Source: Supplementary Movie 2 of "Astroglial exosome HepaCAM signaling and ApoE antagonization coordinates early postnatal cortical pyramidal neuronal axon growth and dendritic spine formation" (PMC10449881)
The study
The authors isolate exosomes (small secreted vesicles) from medium conditioned by cultured mouse astrocytes, using size-exclusion chromatography, add them to primary cortical neurons from embryonic day 14-16 mice, and test whether they affect the neurons' processes, including axons.

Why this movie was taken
It is the treated half of a pair; Supplementary Movie 1 shows untreated control neurons. Here the culture received 1 µg of astroglial exosomes, and by the methods filming began 24 h after they were added (neurons were usually treated at about day 4 in culture; the exact age here is not stated). It is a single greyscale panel that looks like transmitted light; no fluorescent marker is described, and exosomes are not labelled. Leica SP8, 10x objective, 37 °C, 5% CO2, one frame every 3 min for 8 h (161 frames). The printed clock gives time of day, 9:11:39 AM to 5:11:38 PM. No scale bar.

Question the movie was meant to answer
How do the processes of exosome-treated neurons behave over 8 h: do they extend, retract or stay the same length?

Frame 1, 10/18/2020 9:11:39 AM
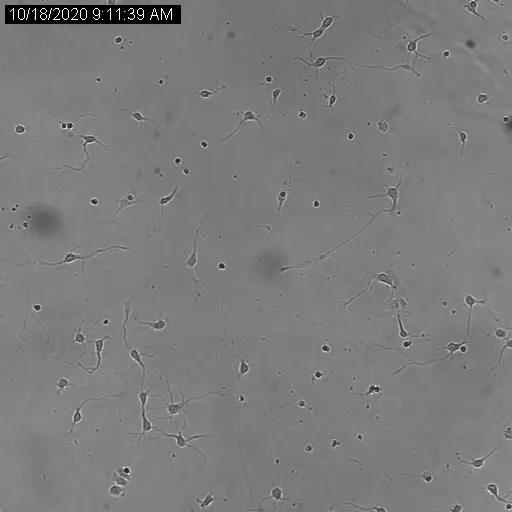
These are embryonic mouse cortical neurons rebuilding their processes on a flat surface after dissociation. In such cultures a neuron first puts out several short neurites, then one outgrows the rest and becomes the axon. Its tip, the growth cone, pushes actin-filled protrusions forward and grips the substrate while microtubules and new membrane fill in behind. When grip or microtubule support fails, actomyosin tension can pull the process back. Astrocytes are known to tip this balance with secreted factors; here their exosomes, far too small to resolve, have been present for about 24 h, and the movie asks which way the balance now runs.

At the start many neurons are attached and already polarised: smooth, tapered cell bodies carry a few short neurites, and several extend one process many cell-body lengths long, probably the axon. Some long processes end in a broadened tip, consistent with a growth cone, and a few reach neighbouring cells, though contact does not show synapses. Other cells are small, round and without processes, probably dead or never attached. Some thin, beaded or broken-looking stretches may be degenerating neurites, but they may equally be intact fine axons whose faint parts are lost to image compression in this frame. These lengths reflect days of growth, so one frame cannot show what the exosomes did.

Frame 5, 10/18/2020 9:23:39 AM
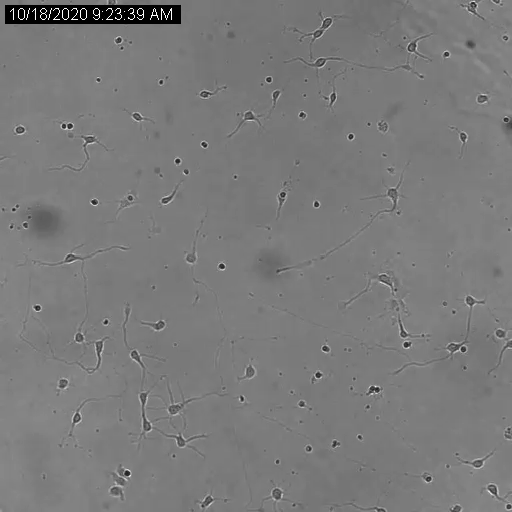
Both extension and retraction are already running in this culture, often within one cell, and several of the clearer changes are extensions. The neuron with the longest axon pushes its broadened tip forward by less than a cell-body width while also lengthening a short neurite, so growth is not confined to the axon. A much finer axon lower down, heading toward the cells on the right, advances its tip by about one width, so rapid outgrowth is not unique to the most conspicuous cell. A thin process descending from one multipolar neuron now forms a continuous line with the neurite of a cell below. The two tips may have met, but faint strands are poorly recorded in these opening frames, so cytoplasm filling a thin existing contact is at least as likely; no synapse is implied. Over the same 12 minutes, this multipolar neuron seems to shorten an upper branch.

Such opposite behaviour suggests local control: actin assembly and substrate grip probably win at some tips, and actomyosin tension at others. Elsewhere a cell body rounds and shifts slightly away from its long process, perhaps because an adhesion gave way. Whether exosomes bias this balance needs longer observation and the control.

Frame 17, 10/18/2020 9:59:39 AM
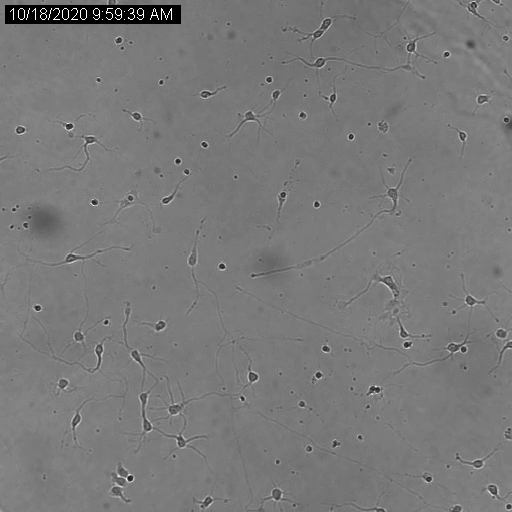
Extension now outweighs retraction in the processes that can be followed. The longest axon advances between two and three cell-body widths while its shaft stays continuous, so microtubules and membrane are probably filling in behind the growth cone. The fine axon lower down keeps pace, adding nearly three. The longest axon's parent cell lengthens one short upper neurite but draws in a side one, again pointing to tip-by-tip control.

The multipolar neuron that had seemed to shorten its upper branch now extends it well past its earlier length, so any retraction was a pause, probably followed by renewed grip and actin assembly. One neuron near the right edge shows several thin neurites, some growing and some perhaps only newly visible, while its link to the cell below thins, perhaps as material redistributes.

A rounded neuron becomes spindle-shaped, still joined to its process, which weakens my earlier idea of lost adhesion. Many other fine axons appear as image detail recovers from the compressed opening frames, so not every new line is growth. Without the control, this trend cannot be credited to exosomes.

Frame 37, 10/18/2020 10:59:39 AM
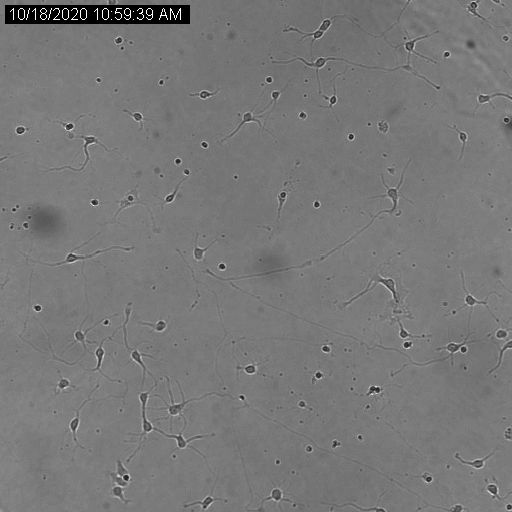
Net outgrowth continues, but it now runs alongside cells dismantling established processes and polarising again. The longest axon advances steadily, four to five cell-body widths in the hour and near its earlier pace, with an unbroken shaft, so assembly behind the growth cone probably keeps up. The fine axon lower down adds about three. Late on, the longest axon's tip bends toward a neighbouring neuron, through guidance, contact or uneven grip. At the right edge another cell extends a thick process, and near the top one axon lengthens at both ends.

That neighbour was a spindle: within about 20 minutes it loses its upper process and rounds, then sprouts two new neurites. Its body parts from the fine strand beneath it, which revives lost adhesion as an explanation. From that strand a thin tip then grows out past the body by about two widths; because it keeps growing after the body has left, the strand probably belongs to another cell. A second neuron lower down shifts away from its neighbour, rounds and becomes multipolar. Both regrow, so this looks like remodelling rather than death, probably actomyosin contraction followed by renewed protrusion.

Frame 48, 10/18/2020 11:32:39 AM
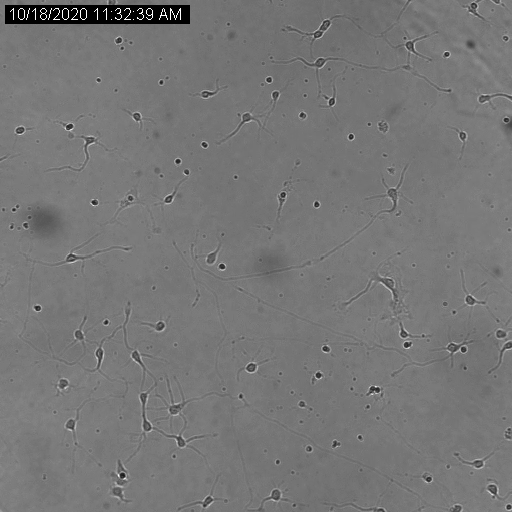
The longest axon keeps growing and its steering becomes clearer: its tip turns sharply upward and advances about three cell-body widths in 33 minutes, somewhat faster than in the preceding hour. The tip reaches the underside of the neighbouring neuron's body at about 11:15, and the body starts to move within minutes, ending more than one width away. That timing suggests repulsion or pushing by the axon, but this neuron was already unstable, so coincidence is possible. Its leading process tip stays nearly in place and probably anchors the pull. Grip on the other side is not wholly lost: a thin tether stretches from the axon to the departing body, and an abandoned upper neurite stays put, with the axon tip arriving at its base.

Elsewhere the top axon gains about one cell-body width, a lower-left neuron extends diverging thin processes, and a previously sparse, roundish neuron lengthens several fine neurites. The fine axon adds more than two widths and reaches another cell's process. By contrast, the multipolar neuron's link to the cell below fades in the middle as a short thick segment moves up it from the lower cell. The contact may have parted, or a strand too thin to resolve may remain. Growth still leads, with local losses.

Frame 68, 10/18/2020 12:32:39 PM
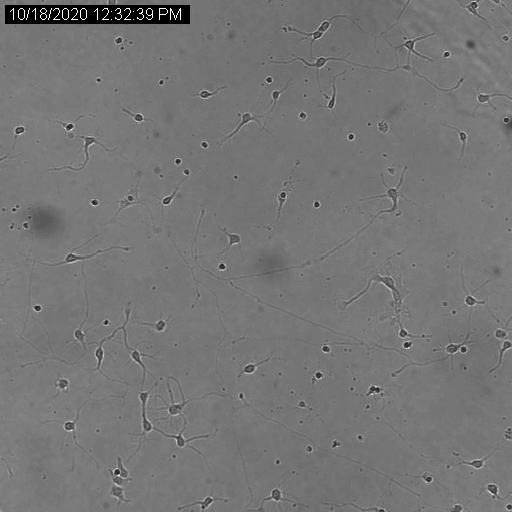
The longest axon gains about three cell-body widths over the hour, most of it in the first half, so it is slowing. Its tip first runs along the neighbour's abandoned upper neurite, which may serve as a track. At about 11:50 a second axon, whose tip had been lying close by, touches this shaft; the contact comes and goes. The unstable neighbour's body moves nearly three widths further away, still tethered to the axon, and sprouts several thin neurites in new directions. Its collapse was therefore reversible, with new protrusions probably finding fresh grip.

Along the multipolar neuron's link, a thick segment travels up from the lower cell and a smaller one down from above, and within about 30 minutes a continuous line again joins the two and persists. A strand probably survived and was refilled. Growth-cone-like actin waves move this way along hippocampal neurites (PMC5741660), though actin is not labelled here and true regrowth is possible.

The fine axon, having met another process, withdraws two widths in about 10 minutes and then regrows, probably probing the contact. Elsewhere the top axon curves upward, a fine process extends leftward below the linked pair, and a roundish neuron becomes spindle-shaped, favouring one side. Growth still leads, with more interruptions.

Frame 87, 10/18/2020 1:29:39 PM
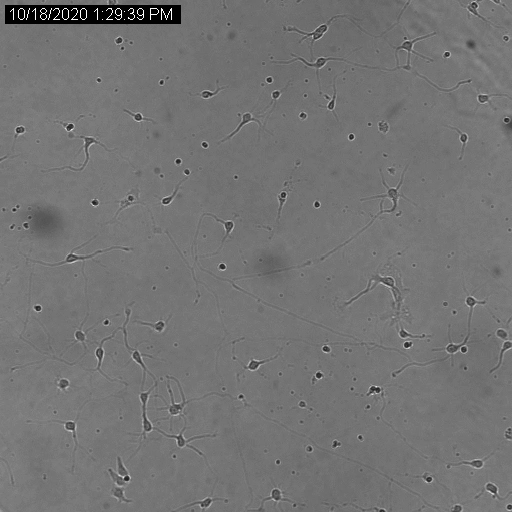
The longest axon now changes from passing its unstable neighbour to contacting it. Axon tip and the neuron's upper process start only about one cell-body width apart; by about 12:56 the axon has arched over onto that process in a continuous line, and its thick end nears the body at about 1:20. As the bridge forms, the neighbour's body shifts about one width toward it. Adhesion at the new contact probably lets tension pull the body, although the cell was already mobile and no synapse is implied. Behind the arch the second axon's contact with the shaft becomes steady from about 1:14. Beyond that junction the line may now contain two axons.

Elsewhere the lower-left neuron lengthens its leftward process by one to two widths as its original long process fades, while the top axon gains less than one and turns outward. The multipolar neuron's link below becomes fainter but persists, as its partner extends another neurite. The fine leftward process also extends by about one width while thinning behind its tip.

Losses continue: a right-edge neuron withdraws side neurites, and the fine axon that met another process repeats its withdrawal before regrowing. Growth still leads among traceable processes, but some tips are slowing or redirecting.

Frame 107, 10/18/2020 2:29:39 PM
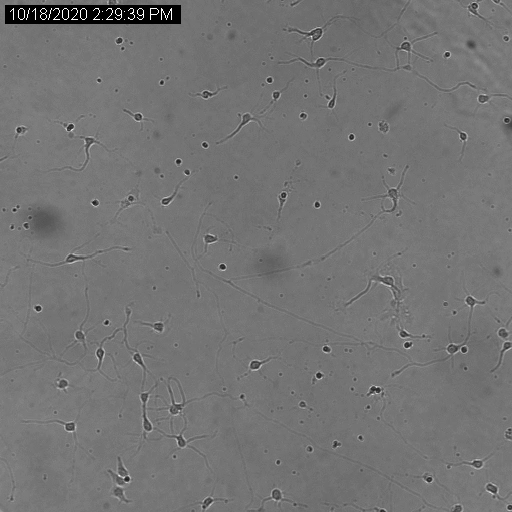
The unstable neighbour pulls its cell body away from the thick process that bridged to the longest axon. The body slides about two widths down into the space under the arch, more than half of this in the last 20 minutes, and moves toward the foot of its old tether on the axon, whose lower process shortens as it comes. That anchor may have drawn the body in. A fine strand still traces the arch, so cytoplasm probably drained back while some adhesions and membrane held. The cell keeps a short, thick stub and sends a thin neurite outward, remodelling again. From about 2:05 a tip grows about one width beyond the arch. It could be the longest axon resuming past a temporary contact, or the second axon arriving along the shared path.

The top axon advances one to two widths and reaches the neuron at its right, probably touching it. The fine leftward process lengthens to the edge of view, the lower-left neuron thickens the base of its own leftward process, and the spindle-shaped cell spreads new lower neurites. Near the top, one of two touching cell bodies is sliding past the other. Growth still leads, but exosome dependence remains untested here.

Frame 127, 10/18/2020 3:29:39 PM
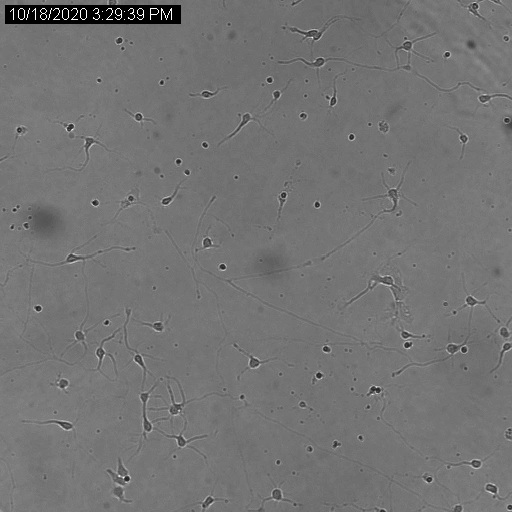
The longest path nearly stalls: its tip advances only about half a cell-body width in the hour, while its end straightens and thickens into a club and the shaft behind stays thin. Microtubules and cytoplasm are probably consolidating length already won, although a club-shaped end can also precede retraction. Where the second axon joins, the original axon looks steadily thinner upstream, so the second may now supply part of this tip. The strand over the arch stays continuous but lets go at its lower end. Beneath it, the unstable neighbour loses its stub and outward neurite, rounds within about 30 minutes, then sprouts short neurites beside the axon shaft.

Elsewhere the spindle-shaped cell thickens a neurite that had been a bent strand reaching up toward the fine axon. A right-edge neuron refills a side neurite while its downward link thins. The top axon slides about one width along the neuron it reached, which becomes more elongated. The lower-left neuron largely loses its downward process, becomes tapered and begins to shift toward its leading process. An upper-left neuron starts to drain its longest process, which thins along its whole length: a clear loss from an established process. Growth and loss now look closer to balance, mostly redistribution.

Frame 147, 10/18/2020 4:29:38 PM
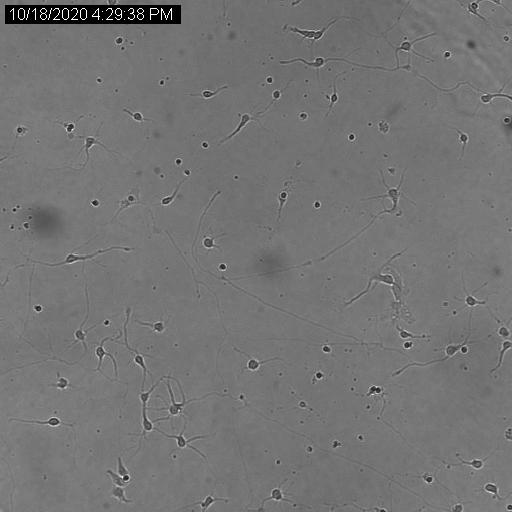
The culture mostly redistributes existing length, with one neuron clearly moving as a unit. The lower-left neuron shifts its body about one width toward its leading process, mostly in the first 40 minutes, and that process's tip follows with a similar advance later in the hour. Leading-process length therefore barely changes overall, and a fine trailing process becomes visible. This resembles migrating neurons elsewhere, where actomyosin and microtubule motors move the nucleus toward an anchored front. Near the top, one of two touching cells has likewise slid past its partner along the partner's process.

The longest path gains only about half a width, but its shaft now thickens beyond the junction with the second axon, which weakens my concern that its club-shaped end foreshadowed retraction. The second axon straightens into the shared shaft at the same time, so it may supply the added thickness. The arch finally breaks up, its outer part first, while the unstable neighbour stays rounded beside the shaft with its short neurites mainly on the far side.

Elsewhere a lower-left multipolar neuron curls an upper neurite into a hook against its neighbour's process, probably through contact or uneven adhesion, and the upper-left neuron's long process keeps thinning. Growth and loss stay near balance; exosome dependence still needs the control.

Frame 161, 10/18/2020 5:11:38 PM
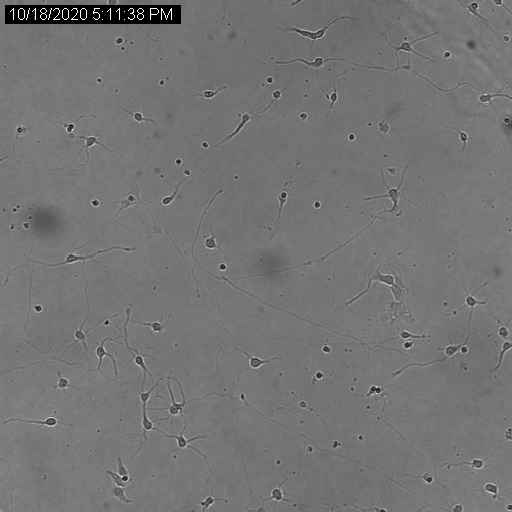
Several neurons make modest extensions in the last 42 minutes, while other processes fail or are rebuilt. The lower-left neuron keeps moving: its leading tip gains about half a cell-body width and its body follows more slowly. The multipolar neuron beside the hooked neurite thickens the far end of an upper neurite whose faint tip already passed a round cell, so this looks more like refilling than new length. That hook largely uncurls, so its contact was not a firm attachment. Higher up, a tapered neuron extends its thick process about one width, reaching a rounded cell.

The longest path barely advances but keeps its thick shaft, consistent with consolidation. The unstable neighbour again swaps neurites, gaining an upright one. A flattened cell on the right thins its upper process, and the upper-left neuron's once-stout long process is now a faint strand, probably through cytoplasmic withdrawal in both.

Over 8 h, followed processes show early net extension, then slower growth and remodelling without general collapse. This shows that exosome-treated neurons can sustain outgrowth; whether exosomes enhance it requires comparison with the untreated culture.

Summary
Dissociated cortical neurons regrow processes when growth cones grip the surface and microtubules and membrane fill in behind. Actomyosin tension opposes this, and each tip appears to be controlled locally. From 9:11 to about 12:30, extension led. The longest axon gained seven to eight cell-body widths by 10:59, turned upward, then slowed from about 12:00. A finer axon below it grew almost as fast, nearly ten widths by 11:35, until it met another process and began cycles of withdrawal and regrowth. The top axon also grew, reaching its neighbour by about 2:30. Meanwhile an unstable neuron repeatedly rounded, moved and sprouted new neurites. From about 2:30, growth and loss were near balance: the longest path gained little, an upper-left neuron drained its long process, and a lower-left neuron became bipolar and shifted its body along its leading process.

Ownership of the late tip is uncertain. A second axon touched the longest axon's shaft at about 11:50 and stayed joined from about 1:14. The original axon thinned upstream while the shared shaft thickened after 3:30, so the second axon may have supplied the late growth.

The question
Processes do all three, with net extension among the long processes I followed. Comparing 9:11, 10:59 and 12:32 shows this best: the longest axon, the fine axon and the top axon advance clearly. Comparing 3:29 with 5:11 shows mostly stable length, small gains and some withdrawals; many short neurites change little over the whole movie. There is no general retraction.

The movie therefore answers partly. In the untreated movie some tips also advance and nothing collapses, but the fastest I found there moved at well under half the early pace of these two axons. That is one field each, the control was filmed about 9.5 h later the same day, and I chose conspicuous processes, so it cannot show that exosomes caused the growth. Measurements across replicates are needed.

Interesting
1. Two axons converge and share a path (11:50–5:11). The junction is certain; bundling and which axon owns the tip are not. In other cultures, axon shafts zip together when adhesion beats tension (PMC5478281). Sparse labelling in two colours, with adhesion-molecule blockade, would test this.

2. Short thick segments travel repeatedly along the neurite linking the multipolar neuron's partner to it, about eight times in 8 h, mostly from the lower cell upward, while the link fades and refills. They resemble actin waves of hippocampal neurons, which move from the cell body toward the tip and need not add net length (PMC5741660). The movement is clear, the actin a guess; labelled actin with myosin or Rho-family GTPase inhibition, in treated and control cultures, would test it.

3. The lower-left neuron goes from several processes (12:32) to one dominant process (3:29), then moves toward it (5:11), and near the top one cell body slides past another. The first resembles the multipolar-to-bipolar switch before migration in developing cortex (PMC4231986). I am confident of the movement, but less so of the parallel. Nuclear and centrosome labels, with myosin or dynein inhibition, could test it; controls would show whether exosomes matter.

The unstable neuron remains a puzzle: it first moved off within minutes of the growing axon touching it (about 11:15), but it was already unstable, so repulsion is only a guess.

